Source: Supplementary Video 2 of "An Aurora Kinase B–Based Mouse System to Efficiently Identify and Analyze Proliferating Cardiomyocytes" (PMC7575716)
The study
The authors built a knock-in mouse in which Dre recombinase switches on tdTomato from the endogenous Aurora kinase B (Aurkb) locus, and test it as a reporter in heart cells. tdTomato is not fused to Aurkb, so it can fill the whole cytoplasm.

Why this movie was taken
To follow live tdTomato-positive cells in culture. Cells were isolated from ventricles of newborn (P1) Tnnt2-Dre × Aurkb-rox-tdTomato mice, in which the reporter is directed to cardiomyocytes. Single panel: grey is transmitted light, pink/red is tdTomato. Inverted microscope, 10× objective, 37°C, 5% CO2. Methods state one image every 30 min for up to 5 days; the printed clock here runs from 23 h 21 min to 1 d 8 h 43 min. Scale bar 20 µm. Unlabelled cells in the field are not identified.

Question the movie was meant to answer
What do tdTomato-positive cells do over time in culture, and does their behaviour match what the reporter is meant to indicate?

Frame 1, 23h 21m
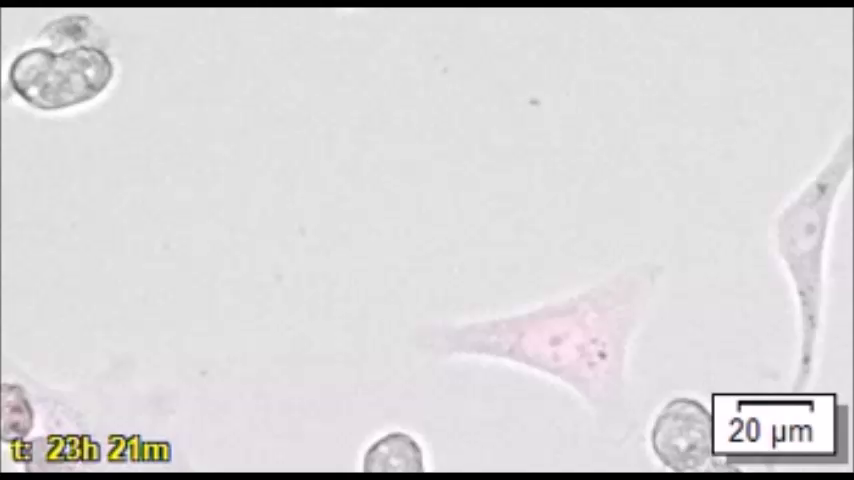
The system is a sparse culture of newborn mouse ventricular cells, taken at an age when cardiomyocytes are leaving the cell cycle. Many go through a last round in which they divide their nucleus but not their cytoplasm, and so become binucleate. Aurora kinase B belongs to the chromosomal passenger complex, which corrects chromosome attachments and later guides cytokinesis. Its gene is transcribed mainly in G2 and M. Here Dre, driven by Tnnt2, unlocks tdTomato at that locus in cardiomyocytes, so signal should mean that a cardiomyocyte has recently expressed Aurkb. It cannot show where the kinase is, and because tdTomato is stable it may outlast mitosis. The movie tests whether positive cells really divide, and whether they finish the job.

At present the central tdTomato-positive cell is in interphase: it is flat and well attached, with tapering protrusions, and dark bodies that are probably nucleoli sit within what looks like a single nucleus. The reporter fills the cell, strongest around the nucleus, where the cell is also thickest. Such a cell could be approaching mitosis or carrying tdTomato from an earlier one. A spindle-shaped neighbour has little or no reporter and is unidentified; the rounded, unlabelled cells are probably poorly attached or dying, since rounding alone does not show mitosis.

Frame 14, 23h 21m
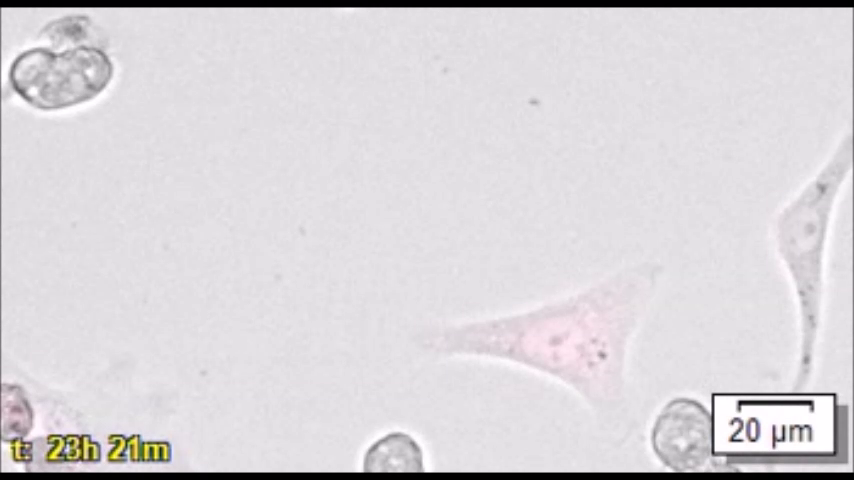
No biological time passes here: the clock still reads 23 h 21 min, so the cells are in the same state and slight shifts in tdTomato tint between the frames cannot be read as a change in Aurkb transcription. The tdTomato-positive cell remains spread and in interphase, with no sign of rounding or chromosome condensation, so the reporter alone still does not tell us whether it is heading into mitosis or carrying the protein from an earlier one.

One earlier reading needs narrowing: only the larger, softer dark bodies are likely nucleoli. The small, sharp cluster to one side of them is more probably cytoplasmic granules such as lysosomes or lipid droplets, since the spindle-shaped neighbour has similar granules along its process, well away from its nucleus. That neighbour is also in interphase, with a clear oval nucleus and a distinct nucleolus.

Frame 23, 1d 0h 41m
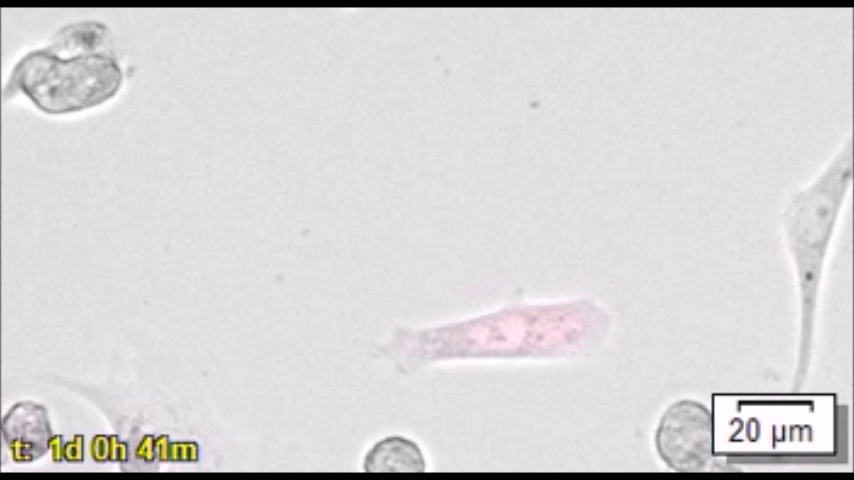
Over these 80 minutes the central tdTomato-positive cell reshapes and moves but does not divide. It has pulled in its side corners, changing from a triangle to a narrow bar. It now has a broad, ragged front at the end away from the spindle-shaped neighbour, and the cell body and nucleus have shifted that way by roughly 10–15 µm. Probably actin-driven protrusion and new adhesions at the front are coupled to actomyosin contraction and release at the rear. Dark bodies, probably nucleoli, persist in the nucleus, which argues for interphase; the granules trail behind it.

The reporter looks somewhat stronger, but a narrower, thicker cell would also concentrate tdTomato in the light path, so this is not clear evidence of new Aurkb transcription.

A second, thinly spread cell at the field edge, with weak tdTomato, has drawn away from a rounded cell, leaving a taut concave margin. The rounded cell's tint fades as they part, so much of it probably came from the flat cell overlapping it.

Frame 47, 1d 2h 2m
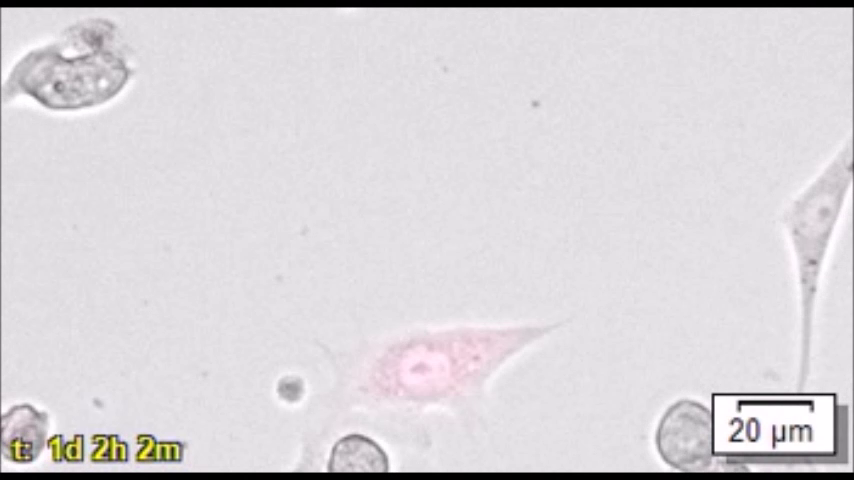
The tdTomato-positive cell keeps migrating away from the spindle-shaped neighbour, and still shows no sign of entering mitosis. Its nucleus moves about 23 µm in 80 minutes, and the cell changes from a bar to a teardrop. A thin sheet spreads ahead of the nucleus, while the rear narrows to a point, probably because old adhesions still hold the tip as actomyosin pulls the body forward.

The nucleus is now a smooth, clear oval with a central dark body, probably a nucleolus. This supports interphase, including possible G2, though it cannot exclude very early prophase. The cell covers about a third more area, yet its average tdTomato does not fall, so its summed signal is about 40% higher. That could be new reporter made before mitosis, but the unlabelled neighbour is slightly brighter in this frame too, so a focus or display change could also produce it.

The rounded cell by the front has shifted about 10 µm. The substrate has not drifted, so it really moved, perhaps pushed by contact with the sheet. The weakly positive flat cell is no longer recognisable at its former site; it has probably moved out of view, or part of the faint sheet may be its own.

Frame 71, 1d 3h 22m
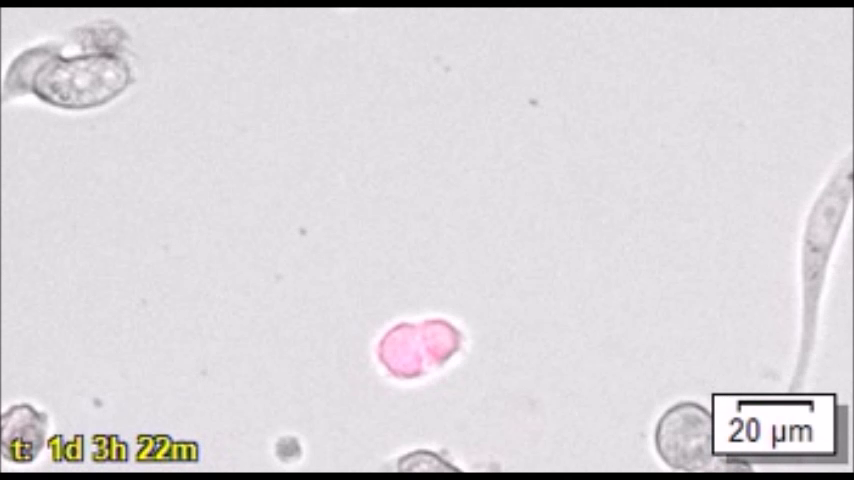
The tdTomato-positive cell has entered mitosis and is now apparently in cytokinesis: within 80 minutes the flat, migrating cell has withdrawn its sheet and tail and become two smooth, touching lobes about 23 µm across together. Indentations on opposite sides and a pale cleft mark a probable cleavage furrow. The lobes lie roughly along the former long axis, as expected if the spindle aligned with it. In other cells, Aurora B at the central spindle helps RhoA-driven actomyosin constrict the furrow. The smooth, paired lobes favour division over apoptotic blebbing, although chromosome separation was not captured. In cultured P1 cardiomyocytes, cells that complete cytokinesis round up, whereas those becoming binucleate stay spread (PMC4558647), so this rounding favours completion.

The earlier interphase cell was therefore probably in late G2. The reporter is more than twice as bright, but the cell covers less than half its former area and the summed signal hardly changes. Rounding alone can explain the brightening; it is not evidence of a burst of Aurkb expression, though saturation of the display could hide a modest rise. The larger lobe holds about 60% of both area and tdTomato, so the furrow probably divides the cytoplasm unequally, though tilt could contribute. Abscission is unproven; furrow regression could still leave one binucleate cell. The spindle-shaped neighbour narrows but remains in interphase.

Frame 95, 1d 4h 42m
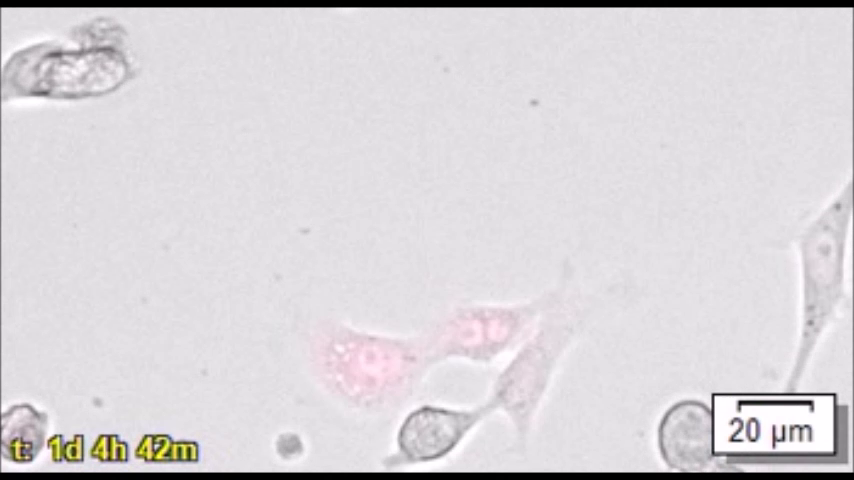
The two lobes have become two flat, tdTomato-positive cells, so the division has gone forward and the furrow has not regressed into one binucleate cell. Their nuclear regions now lie about 30 µm apart, probably because cortical tension fell at mitotic exit and new adhesions let each daughter spread and crawl away. The daughters share tdTomato about 65:35, close to the proportions of the two lobes, which supports an unequal split of the cytoplasm rather than a tilted view. A thin strip of cytoplasm still seems to join them, either a persisting bridge or overlapping sheets, so abscission remains unproven.

The larger daughter has one pale nuclear region with two dark bodies near it, probably nucleoli, although the nuclear outline is not fully clear. The smaller daughter holds two small rounded bodies side by side, perhaps a lobed nucleus or two small nuclei, possibly from uneven chromosome segregation. tdTomato dims per area as the daughters flatten, but their summed signal does not fall, so this is spreading rather than loss.

The adjacent, very weakly positive cell is unlikely to be a third daughter: its signal is far fainter, and a faint, weakly positive edge already lay near the furrowed pair. Whether it is the flat cell seen earlier cannot be told. The rounded cell touching it now extends processes, so my “poorly attached or dying” reading does not fit it.

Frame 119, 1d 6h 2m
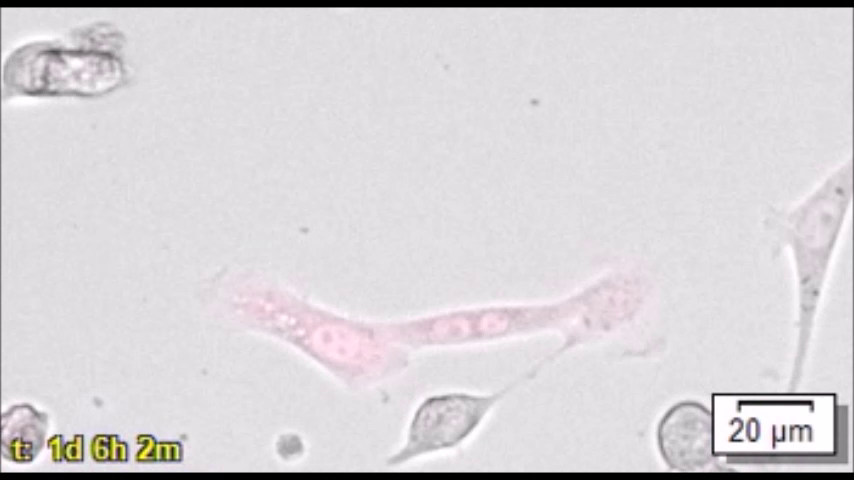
The division holds: both tdTomato-positive daughters are in interphase and are stretching away from each other, with their nuclear regions now roughly 35 µm apart. One extends a ragged front away from its sister and has a single oval nucleus with two dark bodies, probably reformed nucleoli. They remain in contact, but a sheet edge visible where they meet suggests two overlapping cells more than one shared bridge; abscission is still not shown.

The other daughter has drawn out into a narrow strap, and its two nuclear bodies have moved from about 6 to 11 µm apart, each with its own nucleolus-like spot. This favours two small nuclei over one lobed nucleus, probably from uneven or multipolar segregation, although a thin link or a nucleus from an overlapping cell is possible. Failed cytokinesis of the mother would not explain it.

The weakly positive cell has probably crawled to the strap's far end, pulling the formerly rounded cell's process into a thin tether.

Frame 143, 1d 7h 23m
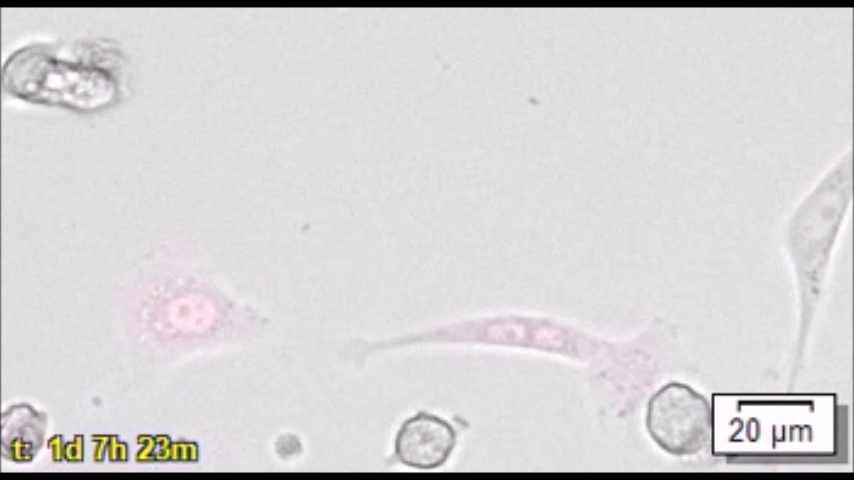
The two tdTomato-positive daughters are now separate cells, which settles the abscission question: about 20 µm of bare substrate lies between their tapered rears, with no visible bridge. The mononucleate daughter moved about 40 µm and its sister about 15 µm in the opposite direction. This probably reflects contact-driven repolarisation, with actin protruding at each free edge and actomyosin retracting the tail, though pulling apart may itself have cut any last link.

The strap-shaped daughter carries both small nuclei with it, still about 11 µm apart, so they belong to one cell. Together they roughly match the sister's single nuclear area, which fits one chromosome set packaged into two nuclei, but DNA content is unknown. The granular, weakly positive patch at the strap's leading end is probably still the separate neighbour, overlapping this daughter's front: its texture and fainter signal match that cell and differ from the smooth strap. No nucleus is visible in it, so it could partly be the daughter's own edge.

Both daughters retain tdTomato in interphase, so the signal here marks a past division. Both look dimmer than 80 minutes ago, but so does the unlabelled spindle-shaped neighbour, so reporter loss cannot be inferred. The formerly tethered neighbour has lost its processes and rounded up, without evidence of mitosis.

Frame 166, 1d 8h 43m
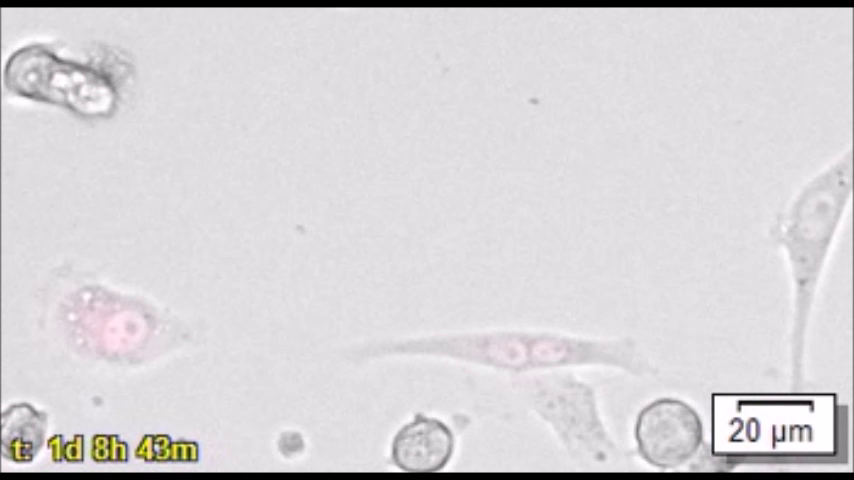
The division has held: about 5 h after cytokinesis both tdTomato-positive daughters are still alive, in interphase and moving as independent cells. The mononucleate daughter crawls another 18 µm or so away, widening the gap to about 40 µm, with its nucleus behind a granular front. Its sister hardly advances; its two small nuclei remain side by side, which supports a binucleate state arising alongside completed cytokinesis.

The sister now ends in its own narrow tip, while a granular, nearly reporter-free sheet with a free edge lies against its flank. This supports reading the earlier granular patch at its front as a separate overlapping cell that has slid aside, although a side protrusion is still possible.

The sister's tdTomato is now visible mainly over its two nuclei. That region is also the thickest, so thin cytoplasm may simply have fallen below detection. The mononucleate daughter and the neighbour's trace of tint also weaken, so part of the fading is probably shared by the whole image and is not evidence of reporter turnover. The spindle-shaped neighbour stays unlabelled and undivided. So this one lineage supports the reporter marking a cycling cell, with signal outlasting mitosis, but does not establish how often positive cells divide.

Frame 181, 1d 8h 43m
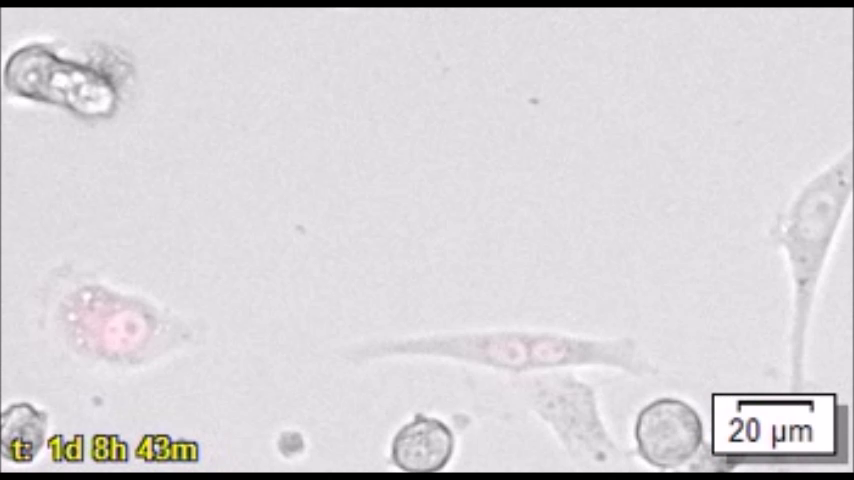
No biological time passes here: the clock still reads 1 d 8 h 43 min, and both tdTomato-positive daughters keep the same outlines, positions and nuclei. The slight tint differences therefore cannot be read as a change in Aurkb transcription or tdTomato turnover.

The movie thus ends with two separate interphase cells from one positive mother, one with a single nucleus and the other apparently with two small ones. The two nuclei have been followed for only about 4 h and their DNA content is unknown, so whether this state lasts cannot be told.

The cells' cardiomyocyte identity rests on Tnnt2-Dre, because sarcomeres and beating cannot be judged here. Persisting tdTomato probably reflects protein made around the earlier G2/M, not a new approach to mitosis.

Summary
A newborn ventricular cell lineage goes through one division. Dre, driven by Tnnt2, unlocks tdTomato at the Aurkb locus, so signal reports Aurkb transcription, mainly in G2/M, and can outlast it. From 23 h 21 min to 1 d 2 h 2 min, the positive mother stays in interphase with one visible nucleus and crawls, remodelling its protrusions and rear. It was probably already in G2. By 1 d 3 h 22 min it has rounded into two unequal lobes, about 60:40, with a probable cleavage furrow; chromosome segregation itself fell between frames. By 1 d 4 h 42 min the daughters are flattening, have re-formed nuclei and share tdTomato about 65:35. They crawl apart, and bare substrate separates them at 1 d 7 h 23 min, so cytokinesis is complete. At 1 d 8 h 43 min both remain in interphase and tdTomato-positive. The larger has a single nucleus, the smaller apparently two small ones. A separate, weakly positive cell probably overlaps the smaller daughter for part of this time. The unlabelled spindle-shaped neighbour never visibly divides.

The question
Partly answered. One tdTomato-positive cell divided into two positive, living cells, as expected if the reporter marks cycling cells. The evidence is the interphase mother (23 h 21 min to 1 d 2 h 2 min), the furrowed pair (1 d 3 h 22 min) and the separated daughters (1 d 7 h 23 min and 1 d 8 h 43 min). The study's other movie shows a second positive cell rounding and dividing. Signal preceded mitosis by hours and persisted for about 5 h after cytokinesis, so positivity does not mean a cell is dividing now. The strong brightening at mitosis can be explained by rounding: the summed signal hardly changes, although display saturation could hide a modest rise. Late dimming is shared by all cells, so neither transcription timing nor reporter loss is resolved. Two chosen lineages and a few negative cells cannot give predictive value, and cardiomyocyte identity rests on Tnnt2-Dre.

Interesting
First, one daughter apparently carries two small nuclei although its mother completed cytokinesis. In the study's other movie, a mononucleate positive cell likewise yields a small mononucleate daughter and a larger one with apparently two nuclei, so the outcome may not be a single accident. Uneven or multipolar segregation could produce this, making binucleation possible without complete failure of cytokinesis. Here the smaller daughter is the binucleate one, unlike in that movie. In cultured P1 cardiomyocytes, binucleation usually appeared in cells that stayed spread, and rounding accompanied full division (PMC4558647); these cells combine rounding with a binucleate product. I am moderately sure that both nuclei belong to this cell, but unsure of the cause. H2B and membrane reporters imaged every few minutes, then DNA-content measurement and chromosome FISH, would test it.

Second, the mononucleate daughter travels a net distance of roughly 65 µm in 4 h. Such motility could mean partial dedifferentiation of a cardiomyocyte, or reporter activation in a non-myocyte. The movement is clear, because the substrate does not drift; its meaning is not. Staining the tracked cells for α-actinin, cardiac troponin T and vimentin would help.

Third, tdTomato looks stronger over the nuclei than over the cytoplasm. This is already so in the mother before mitosis, so it need not come from protein trapped as nuclei re-form. Unfused protein may enter interphase nuclei, or the nuclear region may simply be thicker. The movie's coarse colour resolution cannot separate these. Confocal sections with a volume dye and FRAP would.

